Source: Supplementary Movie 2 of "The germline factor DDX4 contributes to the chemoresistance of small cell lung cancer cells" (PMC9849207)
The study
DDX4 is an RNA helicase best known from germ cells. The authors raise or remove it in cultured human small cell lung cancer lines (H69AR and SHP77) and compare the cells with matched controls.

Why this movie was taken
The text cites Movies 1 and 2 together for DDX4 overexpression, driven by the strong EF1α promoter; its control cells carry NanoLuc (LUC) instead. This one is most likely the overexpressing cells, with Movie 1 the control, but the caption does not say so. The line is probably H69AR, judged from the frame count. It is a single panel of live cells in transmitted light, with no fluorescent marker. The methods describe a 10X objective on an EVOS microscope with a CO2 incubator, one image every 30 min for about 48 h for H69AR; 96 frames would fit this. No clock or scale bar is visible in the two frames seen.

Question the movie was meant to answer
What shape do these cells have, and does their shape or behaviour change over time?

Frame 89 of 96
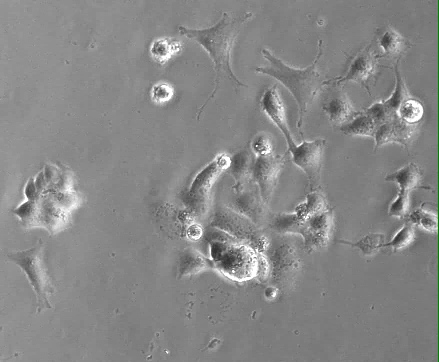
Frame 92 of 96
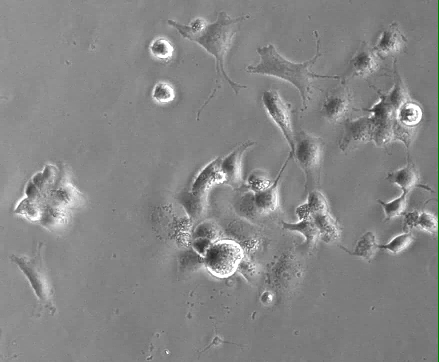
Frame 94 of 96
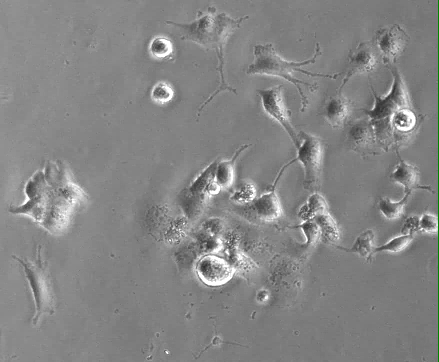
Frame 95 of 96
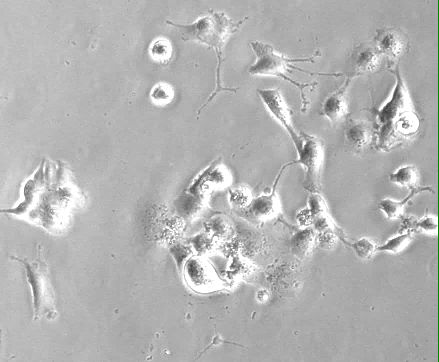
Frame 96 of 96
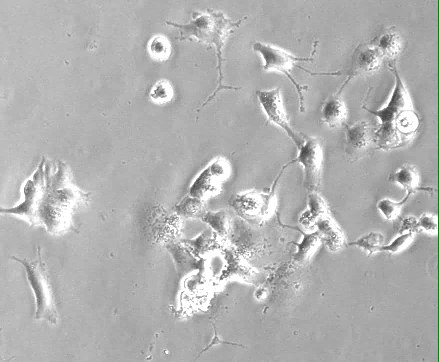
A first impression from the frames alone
A fragment cut off by recoil shortens and then spreads three thin processes. Seen: the large cell's lower stalk breaks as the cell recoils. A tiny body stays at the stalk's end, rounds, and from about frame 90 shows three thin radiating processes that are kept to the end, about 3 h. Known: enucleated cytoplasts and pieces of crawling cells can stay motile because they keep actin, microtubules and adhesions. Inference: this is probably a nucleus-free fragment made by the cell's own contraction. Its triradiate form could be new protrusion, or old adhesions exposed as the body thins.

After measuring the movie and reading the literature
Cut-off cell fragment regrows arms along old tracks
In one event, a large flat cancer cell snapped into a ball and left a small piece stuck to the dish, which rounded up and, over about three hours, lengthened two of its three thin arms back roughly to where the parent had been anchored.

What cannot be settled comes first: there is no DNA, membrane or actin label, frames are 30 min apart, and this is one event in one movie. Lack of a nucleus, surviving fibres and active extension are therefore untested.

A cell that contracts must let go of the dish. If an anchor holds too well, a piece can be torn off. The first reader saw this, and the pixels bear it out. By frame 88 the large flat cell hangs from a stalk forking into a Y. One frame later it is a ball about 60 px away, leaving a small rounded body within about 5 px of the fork. A lower-left tail remains, but along the right arm's path the signal beyond its base falls to background. Debris nearby keeps full contrast in that frame.

From frame 90 three arms are visible. Two lengthen. The right tip stays at x = 230-234 through frame 93, then reaches 246 in frame 96, within about 5 px of the parent's tip in frames 81-85. The lower-left arm returns to about the parent's last tip, judged by eye, then meets the frame edge. The upper arm does not clearly lengthen and sits 2-4 px off the old stalk. The body keeps its radius and, after frame 90, its place.

Several measurements limit this. The right arm is missing in one frame only, and by frame 90 its tip is back at the frame-88 value. Its outer parts in frames 90-91 are within noise. In frame 93 a detached signal lies beyond the parent's tip, so a brief overshoot is possible. Thus one of three arms measurably returns to, and stops near, the parent's anchor. I favour re-extension along the old track, active or passive, over growth into fresh ground or simple exposure of old adhesions.

The supplement names this movie DDX4-OE; Fig. 1d shows the same field with the spot unmarked; text passages read do not mention fragments. Supplementary figure pages were not viewed. In the LUC control a bulb on a thin neck was reabsorbed. No second full event was seen in sampled frames of three other movies, so no DDX4 link can be claimed.

The release step is known: blebbisomes form by one retraction that leaves an attached portion whose tether is cut. Whole daughter cells refill the mother's footprint along retraction fibres. Migrasomes form at fibre junctions. What remains possibly new is a severed fragment refilling its parent's anchor lines, here one event. It needs labels at 1-min intervals.

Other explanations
1. Passive re-wetting: elastic collapse into a bead, then membrane or cytoplasm draining back into surviving fibres (about 15%). For: growth follows the old path and stops near the old tip. Against: arms darken for about 3 h without loss of body radius, though small volumes could hide.
2. Detection limit: fibres persist throughout and only thicken or regain contrast (about 10%). For: distal bins in 90-91 are simply within noise; arm absence is one frame. Against: fixed debris keeps contrast in 89, and the arm's proximal part fell from -15.7/-17.6 to -4.8/-2.4.
3. Migrasome at a fibre fork as the sole account (about 3%). For: right place. Against: migrasomes are 0.5-3 um, take hours to form and neither bleb nor move; this body is present within one 30-min interval. Micron size is unmeasured, so size does not exclude it.
4. Small nucleated cell or settled debris (about 2%). Against: it lies within about 5 px of the Y fork and carries its lower-left tail.

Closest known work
Nearest, opened: PMC11906356, blebbisomes, Nat Cell Biol 2025. Same: one retraction event leaves a portion attached to the substrate, joined by a tether, released when it is severed; anucleate, with actin protrusions, from cancer and normal cells. Differs: defined by continuous blebbing and motility, neither testable nor seen here. Left as new: in the passages I read, no re-extension of arms along the parent's former anchor lines.
PMC7614879 (opened): whole daughter cells respread along retraction fibres into the mother's footprint; contractility severs fibres. Differs: nucleated cells after mitosis.
PMC11473597 (opened): migrasomes form at retraction-fibre junctions; typically smaller and slower.
PMC7842913 (opened): failed rear detachment fragments cells into 'pseudo-cells', caused there by a bacterial effector.
PMC12341899, PMC7500557 (not opened; abstracts): enucleated cells locomote and are studied mechanically.

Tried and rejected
Fixed-angle ray detection: noisy because arms curve (lower-left reach 18, 13, 12 px in frames 89-91, upper 26 then 16); replaced by path sampling and thresholded tips. Automated search for similar bodies: failed its positive control; discarded. Bright bead at frame 79 beside an elongated cell: absent in 78 and 80, likely floating debris. Movie 3 lower-left cell extends and retracts thin arms but is a whole cell. Rounded-cell size in a check used misplaced centres; discarded, so no micron size. Thresholded lower-left tips before frame 88 lock onto the cell edge; not used.

